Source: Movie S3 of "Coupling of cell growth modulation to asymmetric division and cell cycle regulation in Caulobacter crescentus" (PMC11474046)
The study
The authors film single cells of this asymmetrically dividing bacterium, whose divisions give a swarmer daughter (motile) and a stalked daughter (with a thin polar appendage, the stalk), and measure cell growth and DNA replication timing in both.

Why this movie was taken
It is a representative example of the timelapses used to follow DNA replication alongside growth. Strain CJW2022 carries MipZ-eYFP, whose fluorescent patches mark chromosomal replication origins; no other treatment is described. Cells grow on a low-agarose (0.3%) pad, on which swarmer cells can move; the medium is probably PYE at 30 °C. Left panel: phase contrast, with cells dark. Right panel: YFP channel, shown in yellow. The printed clock runs from 0 to 226.5 min over 152 frames, 1.5 min apart; the methods say YFP was generally taken every 3 min, so how the YFP panel is filled between exposures is unsure. Scale bar 2 µm.

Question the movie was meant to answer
How do the number and position of MipZ-eYFP patches in each cell change over time, and how does this relate to cell growth and division in the two kinds of daughter?

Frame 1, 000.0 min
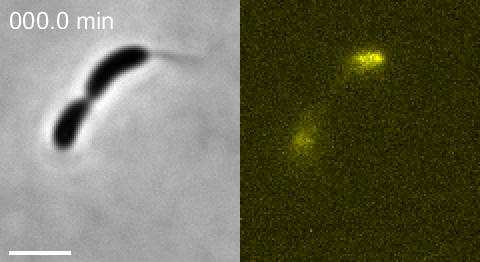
This *Caulobacter* cell is about to finish an asymmetric division, with a replicated origin region already placed near each end. In earlier work, MipZ, a ParA-like ATPase, was shown to gather at origins through ParB bound to nearby parS sites and to inhibit FtsZ polymerisation. Two polar MipZ pools therefore confine the division ring to the region between them, so the reporter marks origins and is also part of the division-site machinery. Normally the stalked daughter restarts replication soon after division, while the swarmer is held back by CtrA until it differentiates. Counting patches as each daughter elongates should show how replication timing relates to growth in the two types.

Here the envelope is pinched to a narrow neck, and the stalk extends from the far pole of the longer compartment, identifying it as the future stalked cell; the shorter one is the future swarmer. MipZ-eYFP is concentrated near both outer poles and scarce at the neck, as expected if division occurs where MipZ is lowest. The stalked-side patch is brighter and stretched along the cell, possibly because its origin has already duplicated, though motion or unresolved structure could also explain this. The swarmer patch is weaker and more diffuse. Whether the cytoplasms are already separate cannot be judged from phase contrast.

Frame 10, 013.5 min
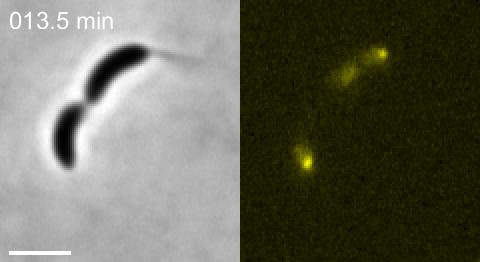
The stalked compartment has probably begun its next chromosome cycle before its sister has visibly detached. Its MipZ-eYFP, stretched at 0 min and compact at 3 min, has become two patches by 6 min: one at the stalked pole and a more smeared one about 1 µm away, near the middle of this compartment. The second patch stays there, 0.9–1.15 µm from the first, in the exposures at 9 and 12 min. This fits an origin being copied and one copy leaving the stalked pole for the new pole, a journey known to depend on ParA and ParB. Replication must have started earlier, since patches separate only after the origin region is duplicated. From 9 to 13.5 min the stalked compartment is about 2.5 µm long, too short a stretch to show clear growth.

The swarmer compartment keeps one dominant patch, as expected for an unreplicated chromosome, though a faint shoulder is not resolved. Between 6 and 9 min it swings around the neck, its visible length rises and its patch sharpens at the outer pole. Its earlier diffuseness was therefore probably tilt out of focus, perhaps with flagellum-driven movement, rather than dispersed MipZ. This hinge-like swing suggests a thin, flexible link; cytoplasmic separation is likely but not shown.

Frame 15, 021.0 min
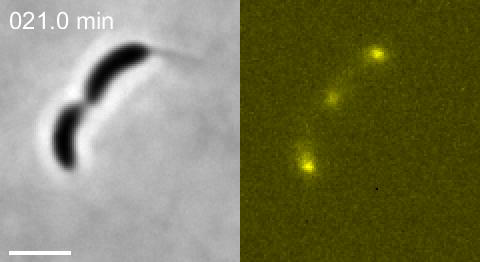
The stalked compartment has finished moving one origin copy across the cell, so it now has an origin region at each end while still joined to its sister. At 12 min the travelling MipZ-eYFP patch was still near the middle of the compartment. By 15 min it was beside the neck, the new pole of this cell, about 1.1 µm further on, and it stayed there. This final leg took 3 min or less, after the copy had lingered mid-compartment since 6 min. Earlier work describes the same order: release from the polar anchor with slow movement, then fast ParA-dependent transport to the opposite pole (PMC10120649). A diffuse tail toward mid-cell fits MipZ's known gradient away from the ParB-bound origin, though origin motion could contribute. In earlier work, MipZ reaching the new pole forced FtsZ left there from the previous division to relocate toward mid-cell (PMC7188993); FtsZ is not visible here.

The swarmer compartment keeps one dominant patch at its outer pole; its faint shoulder comes and goes, giving no evidence of origin separation. The stalked compartment has lengthened by about 2–3% since 13.5 min, while the swarmer's visible length, near 2.05 µm, shows no trend, though tilting could hide a small gain. The daughters may therefore already differ in growth as well as in replication.

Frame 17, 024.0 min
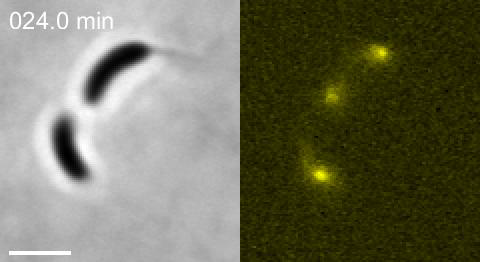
The two daughters now come apart, completing an asymmetric division in which the stalked cell is already well into its next chromosome cycle. The link between them, still visible at 21 min, has thinned by 22.5 min, and by 24 min a clear gap of nearly 1 µm separates the new poles. Separation ends with cutting of the septal peptidoglycan and outer membrane. Earlier work showed that the cytoplasms become isolated well before that, which could explain how the daughters followed different replication programmes while joined.

The freed swarmer cell pivots and shifts away while the stalked cell stays put. Flagellar rotation may drive this, but release of tension at the link or drift would look similar, and it has not swum off.

At separation, MipZ-eYFP shows two polar origin regions in the stalked cell. The swarmer has one dominant patch at its old pole, with a faint tail toward the new pole that fits a MipZ gradient rather than a separated second origin.

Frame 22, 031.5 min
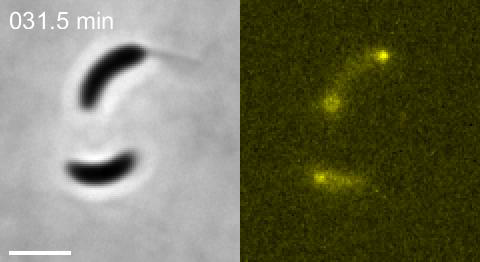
The freed swarmer cell is now reorienting independently of its sister, while the stalked cell keeps its two-origin layout and goes on growing. The swarmer drifts and turns slowly until 28.5 min, then pivots by about 65° within 3 min, ending more than 1 µm from the stalked cell. Accelerating rotation with only about 1 µm of travel fits a flagellum turning a cell hindered by the agarose, though drift remains possible.

Its single dominant MipZ-eYFP patch lies at the old pole through 28.5 min. In the exposure at 30 min it appears nearer mid-cell or the opposite half, with a tail reaching toward the other end. The cell may have flipped end over end, or the origin region may have left the pole. Because the cell turns around this exposure, neither is settled, and no second origin is resolved.

In the stalked cell, polar MipZ patches with weak signal between them leave a low zone where FtsZ could assemble. It has lengthened at roughly 0.35–0.4% per minute since 9 min, reaching about 2.7 µm. The swarmer's visible length stayed near 2.05 µm until 28.5 min and reads about 0.1 µm longer afterwards, as its tilt changes. The swarmer thus gains little while it is on one origin, which would fit slower growth before replication, but its changing tilt makes this tentative.

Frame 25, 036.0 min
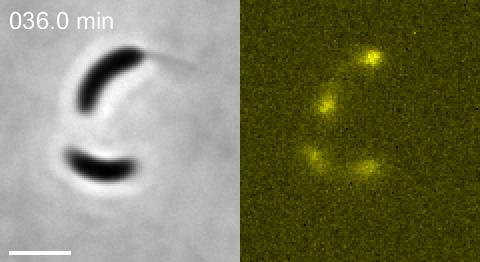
The swarmer daughter has probably now replicated its origin region and sent one copy across the cell, so both daughters appear to be in a new chromosome cycle. Its MipZ-eYFP, one patch with a tail at 31.5 min, becomes two patches about 1.9 µm apart near opposite poles by 33 min. The second is weaker at first but similar in brightness in a fresh exposure at 36 min, which argues against a passing blur. The tail may therefore have included an origin in transit. MipZ collecting at a pole without an origin is a less likely alternative.

Replication normally follows CtrA clearance and DnaA action. Here separation trails the stalked sister's (6 min) by about 27 min, yet comes within 10 min of visible detachment. The swarmer still pivots by about 30° between 34.5 and 36 min and shows no stalk, so origin separation may precede full loss of motility, if the flagellum drives this. The stalked cell keeps its bipolar origins, with little elongation.

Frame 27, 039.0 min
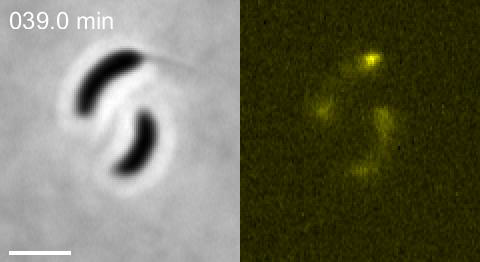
The swarmer daughter is still moving while it keeps an origin region near each pole, so completed origin separation has not yet brought settled stalked-cell behaviour. It travels about 1.5 µm and turns nearly 80° in two similar steps, with one pole leading and its concave side kept inward, so the crescent slides along an arc close to its own curvature. The stalked sister stays in place, making bulk gel drift unlikely. A flagellum working against agarose could drive this, as could retraction of polar pili; either would be far slower than free swimming, and neither appendage is visible.

MipZ-eYFP updates only at 39 min and again sits at both swarmer ends, strengthening the two-origin reading. Its smearing and bridging signal could be motion during exposure or the MipZ gradient. In the stalked cell, the stalked-pole patch is now much stronger than the new-pole patch, but one exposure cannot show MipZ redistributing, since focus may differ. Both origins remain separated, with little elongation.

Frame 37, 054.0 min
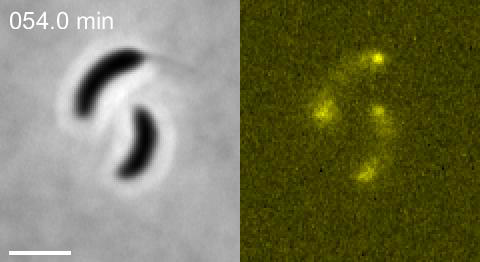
Both daughters now hold one separated origin pair each and lengthen together, probably while the rest of each chromosome is still being copied. Successive YFP exposures from 42 to 54 min keep showing MipZ near both poles of the former swarmer, firmly supporting completed origin separation. Neither cell gains a third patch, as expected when initiation is limited to once per cycle; in earlier work, returning CtrA and reduced DnaA activity helped enforce this.

The former swarmer lengthens from about 2.2 to 2.35 µm, at least as fast for its size as the stalked cell, which goes from about 2.8 to 2.9 µm. Its visible length was nearly flat until 28.5 min, so its growth may have picked up around the time its origins separated. Some of the change could be a tilted cell lying flat.

The stronger end varies between exposures: the stalked cell's new-pole patch recovers from its dimness at 39 min, so that imbalance was not lasting. MipZ exchange or small focus changes could explain this. MipZ stays weaker between the poles, leaving a place for FtsZ, but neither cell is visibly constricted.

The former swarmer no longer travels, only rocking slightly near 49.5 min. It may be losing its flagellum and settling, or be held by the gel; no stalk is resolved.

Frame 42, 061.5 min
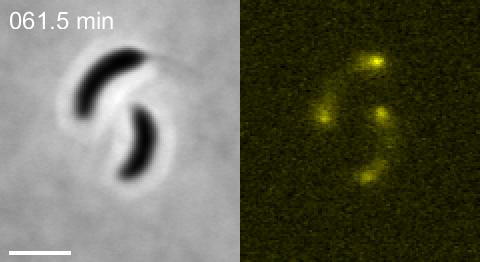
Both daughters stay in the stage after origin separation, each keeping one segregated origin pair while growth remains slow. Fresh MipZ-eYFP exposures at 57 and 60 min again show a patch near each end of both cells and no third patch. Neither has therefore visibly separated another origin pair, probably because the rest of the chromosome is still being copied and segregated.

MipZ remains scarce around mid-cell, with tails reaching inward from the poles, as expected for its gradient. The patches stand out more sharply than at 54 min, but the background has darkened too, so this need not mean more MipZ at the origins. The low zone could already hold an FtsZ ring, yet neither envelope is visibly pinched.

The former swarmer shifts by only a few tenths of a micrometre and partly returns, without travelling, which strengthens the view that it has settled or is trapped. No stalk is resolved on it, and lengthening in either cell is barely detectable over 7.5 min.

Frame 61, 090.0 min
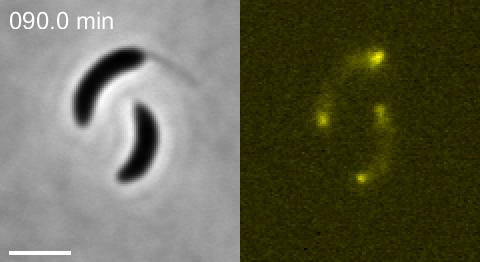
Both daughters have now elongated measurably without separating more origins, so each spends this stretch growing on one segregated pair. Between 61.5 and 90 min the stalked cell gains roughly 0.3 µm and the former swarmer about 0.25 µm, close to 0.3% per minute in both. After origin separation the two cell types therefore grow at similar relative rates here. The stalked pole stays put while the new pole advances. This suggests that the stalked end is held, but does not show where wall is added. In earlier work, much of the elongation at this stage came from FtsZ-directed synthesis near mid-cell.

The MipZ-eYFP patches move apart with the poles, from about 2.5 to 2.7 µm in the stalked cell, as expected if the origins are anchored there. Patch brightness rises and falls between exposures, with no lasting trend.

Neither cell is visibly pinched, even though the stalked cell separated its origins about 84 min ago. The wild-type stalked cell filmed in the same study lengthened nearly twice as fast, about 0.55% per minute, and divided again after about 95 min. Growth and the cell cycle are therefore slow here, whether through the strain, the repeated YFP exposure or the medium. The former swarmer remains settled, with no resolved stalk.

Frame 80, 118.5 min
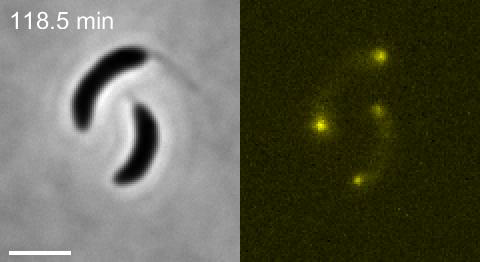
The former swarmer may now be building its own stalk: a faint projection becomes visible at the pole facing its sister from about 100–105 min and is still there at 118.5 min. Followed through its earlier turns, this is the pole that held the MipZ patch at separation, so it is probably the old, once-flagellated one. If the projection is a stalk, its growth became visible more than an hour after origin separation. It is short and close to the phase halo, so this remains tentative. It would fit the loss of travel since 54 min, suggesting differentiation rather than trapping alone.

Both cells keep elongating slowly on one origin pair. The stalked cell gains about 0.25 µm, or 0.25% per minute, and its MipZ-eYFP patch spacing rises from about 2.7 to 3.0 µm. The former swarmer slows to about 0.15% per minute, gaining 0.1 µm. The stalked cell's new-pole patch is the brighter one in most exposures from 102 min, but the balance reverses at 108 min, so lasting MipZ redistribution is not established. MipZ stays low around mid-cell. The stalked cell's mid-cell width is at most about 5% below its flanks by 117 min, too little to call a constriction.

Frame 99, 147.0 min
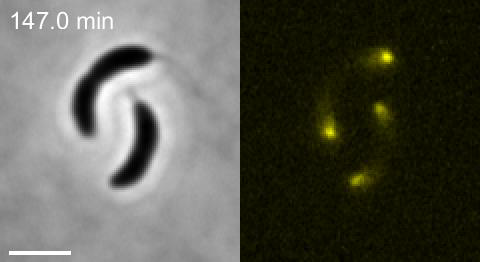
The stalked cell is constricting for its next division. Its mid-cell width falls 10% below its flanks at about 124 min and more than 25% below by 147 min, when a notch is clear on the outer curve and the cell bends more sharply there. The steady narrowing makes bending alone an unlikely cause. The notch lies in the MipZ-poor zone between the two polar MipZ-eYFP patches, slightly nearer the new pole, which would leave a shorter swarmer compartment. In earlier work, FtsZ assembled where MipZ was lowest and recruited the septal wall machinery; here FtsZ is unseen. Constriction thus becomes measurable nearly 120 min after origin separation.

The stalked cell keeps lengthening, by about 0.4 µm to 3.9 µm, but its inward-turning new pole keeps straight-line patch spacing at about 3.0 to 3.1 µm. The former swarmer gains about 0.25 µm, at 0.3% per minute against 0.34% in its sister, so the two again grow at similar relative rates. Its mid-cell narrows by less than 10%, too little to be sure of a notch. Its faint polar projection persists, strengthening the stalk reading. Its patch at that pole looks lobed at 141 min but not at 147 min, so no third origin is established.

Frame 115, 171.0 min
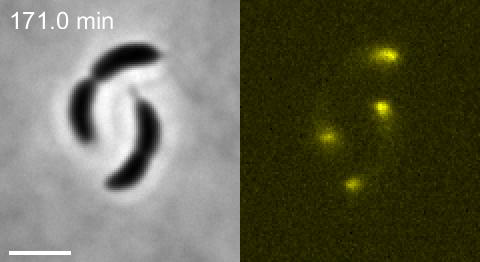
The stalked cell is now well into division: its waist narrows steadily on both sides from 147 min to a thin neck by 171 min. The neck lies in the MipZ-poor zone and leaves a slightly shorter new-pole compartment, the next swarmer. FtsZ-directed septal wall synthesis probably drives the narrowing; cytoplasmic separation cannot be judged. The cell gains nearly 0.5 µm in these 24 min, about 0.5% per minute in length, faster than before, as expected if building two new poles adds to elongation.

The former swarmer has begun constricting too. Its waist passes 10% narrowing at about 154 min and exceeds 20% by 171 min, nearer the pole opposite its more distinct stalk-like projection, while its length still rises by only about 0.3% per minute. At equal depth it trails its sister by about 30 min, similar to their 27 min gap in origin separation. Both therefore take about 120 min from origin separation to measurable constriction, so the later replication start is carried through to division.

MipZ-eYFP stays bipolar as patch spacing grows from about 3.0 to 3.3 µm in the stalked cell and 2.4 to 2.6 µm in its sister. The stalked-pole patch is compact at 165 min and stretched at 171 min, so a new origin duplication is possible but unresolved.

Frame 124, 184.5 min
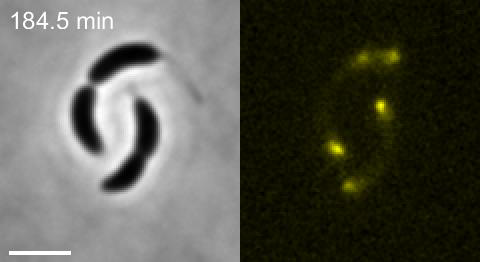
The stalked compartment has begun another chromosome cycle before its division is complete, repeating the order seen at 6 min. Its MipZ-eYFP at the stalked pole is one stretched patch until 175.5 min but two by 177 min, and successive exposures keep them about 1 µm apart. One origin copy has therefore probably left the pole, roughly 170 min after the previous separation, but it has not yet moved further toward the new pole. The stalk, about 2 µm long, also comes into focus at 177 min, so better focus may have revealed an existing pair, and the stretching at 171 min was probably early separation.

The new-pole compartment swings inward around a thinning neck while keeping one MipZ patch, as expected for the replication-arrested swarmer fate. The patch sharpens as the cell comes into focus, so this need not mean MipZ recruitment. A thin link remains.

The former swarmer's constriction deepens on both sides. Its patches move from about 2.6 to 2.75 µm apart, with no third patch, so it still trails its sister.

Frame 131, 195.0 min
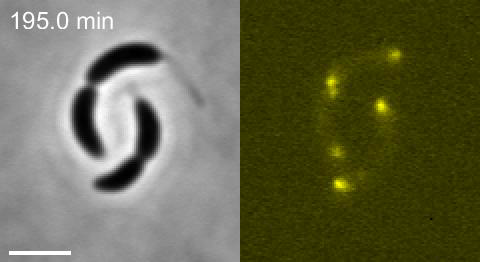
The new-pole compartment has probably replicated its origin and carried one copy across while still attached, so the arrest I expected at 184.5 min was, at most, brief. Its MipZ-eYFP, one oblong patch at 184.5 min, resolves into two about 0.5 µm apart by 186 min and 1.2 µm apart at 189 min. By 192 min one copy has reached the neck while the other remains at the outer pole. This progressive transit argues against MipZ simply collecting at the new pole, and fits ParA-dependent transport.

The stalked compartment's travelling origin also covers its last 1.3 µm to the neck by 186 min, again rapidly. The paired signal at the neck by 195 min is therefore probably one origin from each compartment. Origin separation in the prospective swarmer trails its sister by only about 9 min, against 27 min last cycle, so being a swarmer does not impose a fixed delay here.

The former swarmer's neck narrows further, and its new-pole half swings slightly outward, still without a third patch.

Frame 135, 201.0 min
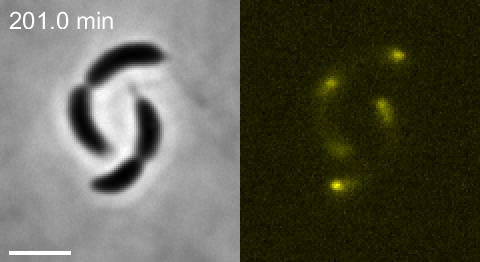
The former swarmer still shows one MipZ-eYFP patch at each end while its division goes deeper, so it has not clearly begun another chromosome cycle. Its patch at the stalked pole is compact at 195 min, gains a tail by 198 min and is stretched about 0.5 µm along the cell by 201 min. Two origins are not resolved, and focus has shifted by 201 min, since the sister's stalk blurs and the prospective swarmer's outer patch turns diffuse. The patch at the opposite pole stays compact, so early origin movement remains possible. The projection at the stretched-patch end is now more distinct, about 0.5 µm long, strengthening the stalk reading. The waist keeps narrowing, from about half to about 40% of the flanking width.

The older sister's two compartments remain joined by a very thin link, around which the prospective swarmer swings its outer pole inward by about 0.3 µm. Such flexibility suggests that little septal wall remains. Since about 180 min its stalked compartment has lengthened by roughly 0.55% per minute and the prospective swarmer by roughly 0.35%. The difference runs the same way as after the first division, although tilt could contribute. The pair of patches at the neck is no longer resolved at 201 min, more likely from motion or focus than from loss of origins.

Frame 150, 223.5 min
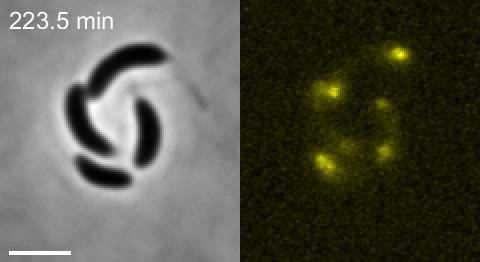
The former swarmer completes its division after its stalked half has begun another chromosome cycle. That half's MipZ-eYFP is a compact patch with a variable tail from 204 to 216 min, while the waist thins to a fine neck. By 219 min, with the neck still intact, a patch lies about 0.8 µm from a weak polar one, and by the 222 min exposure patches sit near both ends, fitting rapid, probably ParA-driven transport. Separation comes about 186 min after its previous one, against roughly 170 min in its sister.

The halves still touch at 222 min and are apart by 223.5 min, as the freed new-pole daughter shifts and turns by about 50° from its pose at 219 min, through tension release or flagellar activity. It keeps one dominant outer-pole patch, stretched perhaps by motion.

In the older sister, the new poles slide side by side, suggesting a severed or nearly severed septum, though they still touch. Two patches there resolve again, supporting one origin from each compartment, so the prospective swarmer keeps its bipolar pair.

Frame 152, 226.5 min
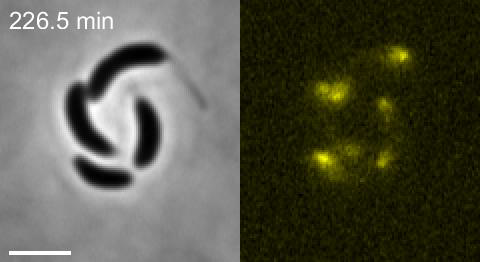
The system ends with one new chromosome cycle under way in three of the four cells, while the daughter just freed by the former swarmer is still on one visible origin. That daughter's MipZ-eYFP, stretched at 223.5 min, is now a compact outer-pole patch with a short tail in the only fresh exposure. This supports motion, rather than origin separation, as the cause of the stretching.

Its stalked sister holds a patch at each end, and their spacing grows from about 1.6 to 1.8 µm as the new-pole patch nears the tip. The travelling origin has probably finished its crossing, though a small cell shift could contribute.

In the older pair, two patches remain resolved where the new poles overlap, and the prospective swarmer keeps a weak outer-pole patch, fitting a bipolar pair in each cell. The poles still touch, so detachment is not seen.

The cells have not moved or grown measurably over 3 min. Whether the freed daughter separates origins as early as its swarmer-side relatives remains open.

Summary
Each *Caulobacter* cell copies its origin, keeps one copy at the old pole and sends the other to the new pole. It then grows on that pair and divides between the two origins, where MipZ is scarce and, from earlier work, FtsZ can assemble. The stalked compartment separated its origins at 6 min, still attached to its sister, and the travelling copy reached the new pole by 15 min. The cells parted by 24 min, and the swarmer had two polar patches by 33 min. Until 39 min it still moved, then it settled, and a probable stalk appeared from about 100–105 min. Both cells grew slowly on one origin pair; constriction became measurable at about 124 min in the stalked cell and 154 min in the former swarmer. The stalked cell's next cycle began before detachment: its stalked half showed two patches at 177 min and its prospective swarmer at 186 min. The former swarmer's stalked half followed by 219 min, and its halves parted by 223.5 min. The freed daughter still had one visible origin at 226.5 min.

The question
Partly answered. In each cell, one polar MipZ-eYFP patch became two, near opposite poles, and no third was resolved until constriction was advanced. Patch spacing grew with the cell, from about 2.3 to 3.3 µm in the stalked cell by 171 min, and measurable constriction followed separation by about 120 min in both types. The swarmer's 27 min delay in origin separation thus reappeared as a delay of about 30 min in constriction. Stalked compartments separated origins first: 6 against 33 min, then 177 against 186 min, and in the former swarmer's division 219 min against not yet by 226.5 min. Growth differed mainly around division. From 9 to 28.5 min the stalked cell lengthened by about 0.37% per minute while the swarmer, on one origin, did not measurably lengthen. From 42 to 90 min, with two origins each, both grew by about 0.3% per minute. From 180 to 201 min the stalked compartment again outpaced the prospective swarmer, about 0.55 against 0.35% per minute. Frames at 31.5, 90, 184.5 and 226.5 min show these states. Patches reveal origin separation, not initiation or completion of replication. Tilt affects the swarmer's length, and one lineage, growing more slowly than the wild type in another movie of the study, cannot establish typical rates or timing.

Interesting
1. A prospective swarmer separated origins while attached (186–192 min). Its G1-like arrest may start at cytoplasmic isolation, making visible detachment a late landmark, or the arrest may be very short. I am fairly confident of the separation but not of the cause. Photobleaching a diffusible protein would time isolation, and a labelled replisome would time initiation.

2. Origins twice moved in stages: in the stalked compartment a copy lingered about 1 µm from the old pole, near mid-compartment (6–12 and 177–183 min), then crossed to the new pole within about 3 min. Earlier work describes polar release with slow movement, then fast ParA-driven transport (PMC10120649). I am moderately confident that this is the same sequence. Faster imaging of ParA and ParB, with ParA mutants, would test it.

3. The swarmer still travelled at 36–39 min, after origin separation, and its probable stalk appeared over an hour later. Replication and polar remodelling may be loosely coupled. Confidence is low, because gel or pili could explain the movement and the projection is faint. Labelling flagellum, pili and stalk in flagellar and pilus mutants would separate these.

